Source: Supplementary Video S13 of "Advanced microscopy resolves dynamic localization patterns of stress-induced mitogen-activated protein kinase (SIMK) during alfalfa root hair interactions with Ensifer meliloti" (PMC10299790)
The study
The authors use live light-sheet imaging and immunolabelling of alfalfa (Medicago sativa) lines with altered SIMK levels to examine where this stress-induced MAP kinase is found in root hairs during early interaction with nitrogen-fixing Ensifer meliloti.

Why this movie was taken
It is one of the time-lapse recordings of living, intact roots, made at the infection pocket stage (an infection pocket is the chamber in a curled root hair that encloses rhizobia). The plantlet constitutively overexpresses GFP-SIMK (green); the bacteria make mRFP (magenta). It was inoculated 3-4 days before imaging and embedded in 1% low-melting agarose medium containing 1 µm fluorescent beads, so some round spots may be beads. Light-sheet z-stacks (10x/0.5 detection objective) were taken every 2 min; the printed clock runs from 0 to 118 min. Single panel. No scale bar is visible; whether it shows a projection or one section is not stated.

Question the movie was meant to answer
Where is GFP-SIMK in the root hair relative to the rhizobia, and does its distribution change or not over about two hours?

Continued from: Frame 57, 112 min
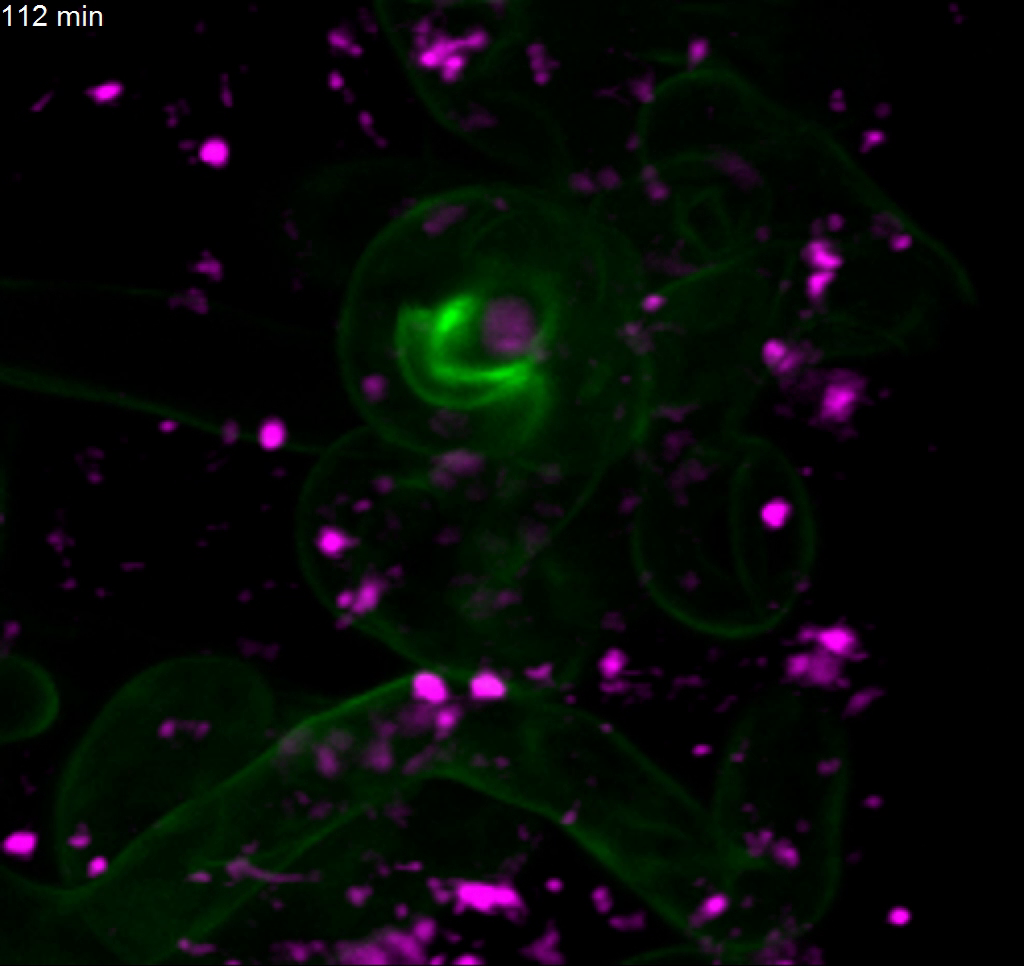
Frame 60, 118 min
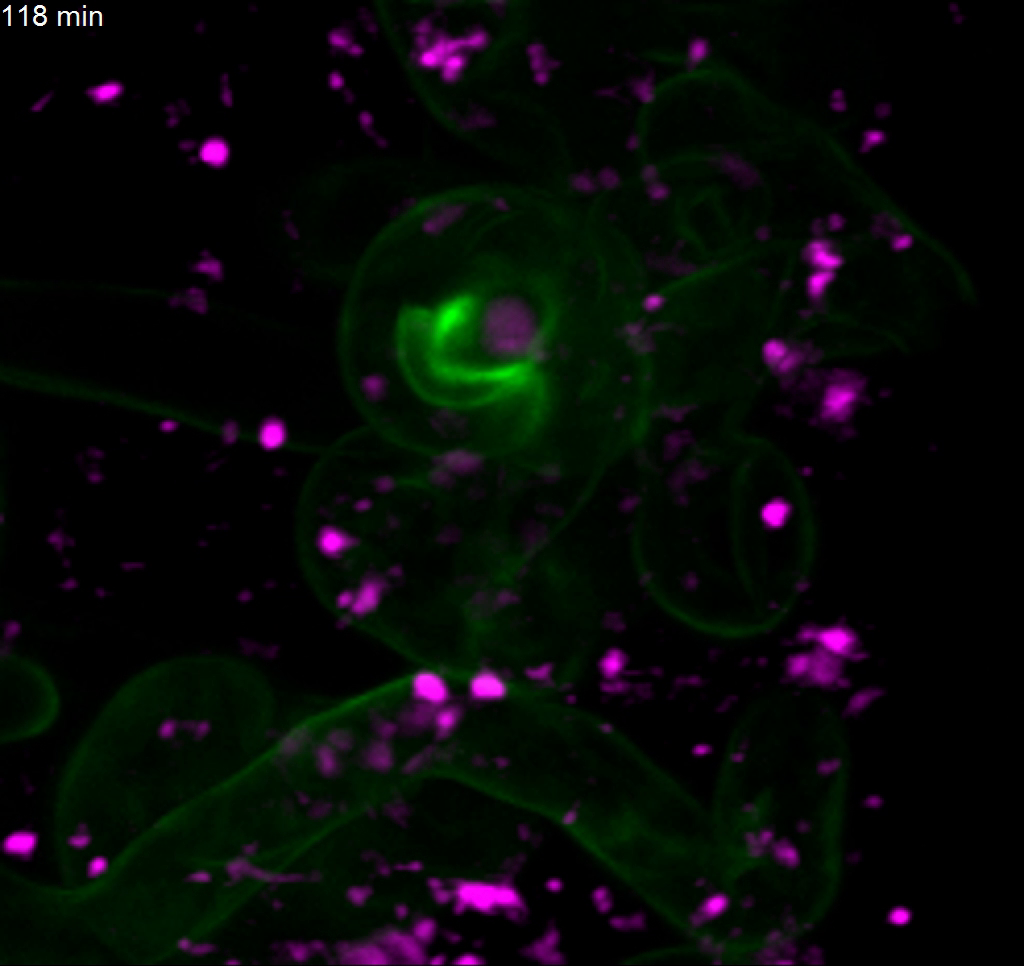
The curled hair ends the recording with GFP-SIMK still cupped around the infection pocket. The arcs and far-side rim hold their places at 118 minutes. They are about a sixth dimmer than at the start, but so are the other hairs, so this is probably bleaching and not loss of SIMK from the pocket. The diffuse tail beneath the arcs differs slightly in shape, and the thin curved strand beside the pocket is strong again at 114 and 118. The probable rhizobial colony has neither visibly grown nor sent out a thread.

The host cytoplasm stays mobile to the end. In the long hair's descending arm, the thin strands of 112 minutes give way to patches by 116 to 118, and a bright oblique strand fills the base of its upturned end at 118. A strand also stands out in the swollen region below the curl at 116.

For this hair, then, the movie's answer is a lasting accumulation on the host side of the pocket, without detectable redistribution over two hours. Photobleaching recovery could test whether SIMK molecules exchange there, and a free-GFP control whether the enrichment exceeds that of cytoplasm. Kinase activity remains unmeasured, and overexpression might exaggerate the accumulation.

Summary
In this symbiosis, a root hair responding to rhizobia curls and encloses bacteria in a pocket outside its plasma membrane, while host kinases such as SIMK act in the host cell. From 0 min, one curled hair already concentrates GFP-SIMK in nested arcs, with a weaker far-side rim, around a rounded mRFP body that is probably the trapped colony. The hair holds this arrangement through 118 min. The colony neither visibly grows nor sends out an infection thread. Rhizobia in *Medicago* infection threads move about 2–6 µm per hour and take at least 3.6 h to divide (PMC12961261), so two hours is short for growth; a steadily advancing thread in plane should have shown, but a slow or out-of-plane one could be missed.

Host cytoplasm elsewhere keeps moving. In the long neighbouring hair, GFP-SIMK strands and loops form and dissolve throughout, clearly at 2–6, 54–58, 76–80 and 98–118 min, and reach its upturned end at 96 and 118. The swollen region below the curl is almost as active. These are probably cytoplasmic strands remodelled around vacuole lobes. The curl is much quieter, apart from a thin strand beside the pocket that comes and goes. The pocket pattern therefore lasts far longer than cytoplasmic arrangements in the long hair, through SIMK binding, a stabilised cytoplasmic pool, or both.

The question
GFP-SIMK lies around the probable rhizobial colony, mainly on one side, with little signal over it. Its distribution does not detectably change over two hours: frames at 0, 32, 64, 96 and 118 min show the same arcs and rim, apart from shared drift and slight variation in the diffuse tail beneath the arcs. The arcs dim by about a sixth, in step with other hairs, staying 3.3–3.5 times as bright as those.

The movie answers clearly whether the visible pattern persists in this one hair. It answers only partly where SIMK is, because depth is unresolved, the colony's identity is inferred, and no free-GFP control separates recruitment from thick cytoplasm. Because most of the curl is still, it also cannot show that the pocket alone is stabilised. It does not show when the accumulation began, whether molecules exchange, or whether the kinase is active.

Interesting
First, the host surrounds the colony unevenly: two strong nested arcs on one side, a weak rim on the other. The arcs could be cytoplasmic layers of the folded hair, or a polarised domain preparing infection thread entry. The sharp bend of the long hair also keeps a GFP-SIMK rim throughout, about a quarter as bright, so folding alone might explain some of the signal. The asymmetry is clear, its meaning uncertain. Three-dimensional imaging with membrane and free-fluorophore markers, followed until a thread forms, would test this.

Second, the inner arc has a thick, bright end beside the colony throughout. It might be dense cytoplasm or the nucleus, which is linked by cytoplasm to the growing infection thread in *Medicago* (PMC12961261). GFP-SIMK is mainly nuclear and cytoplasmic in alfalfa (PMC13248438), and in a companion recording of another curled hair a spindle-shaped body, probably the nucleus, is its brightest structure. No such body is evident elsewhere in this curl, but no nuclear outline is visible either. A nuclear marker would decide it.

Third, mRFP patches on or over the long hair have no comparable GFP-SIMK cup, so enclosure may matter more than contact. Confidence is low, because depth is unknown and some spots may be beads. Comparing confirmed surface and enclosed bacteria across many hairs, including Nod-factor-deficient strains, would help.

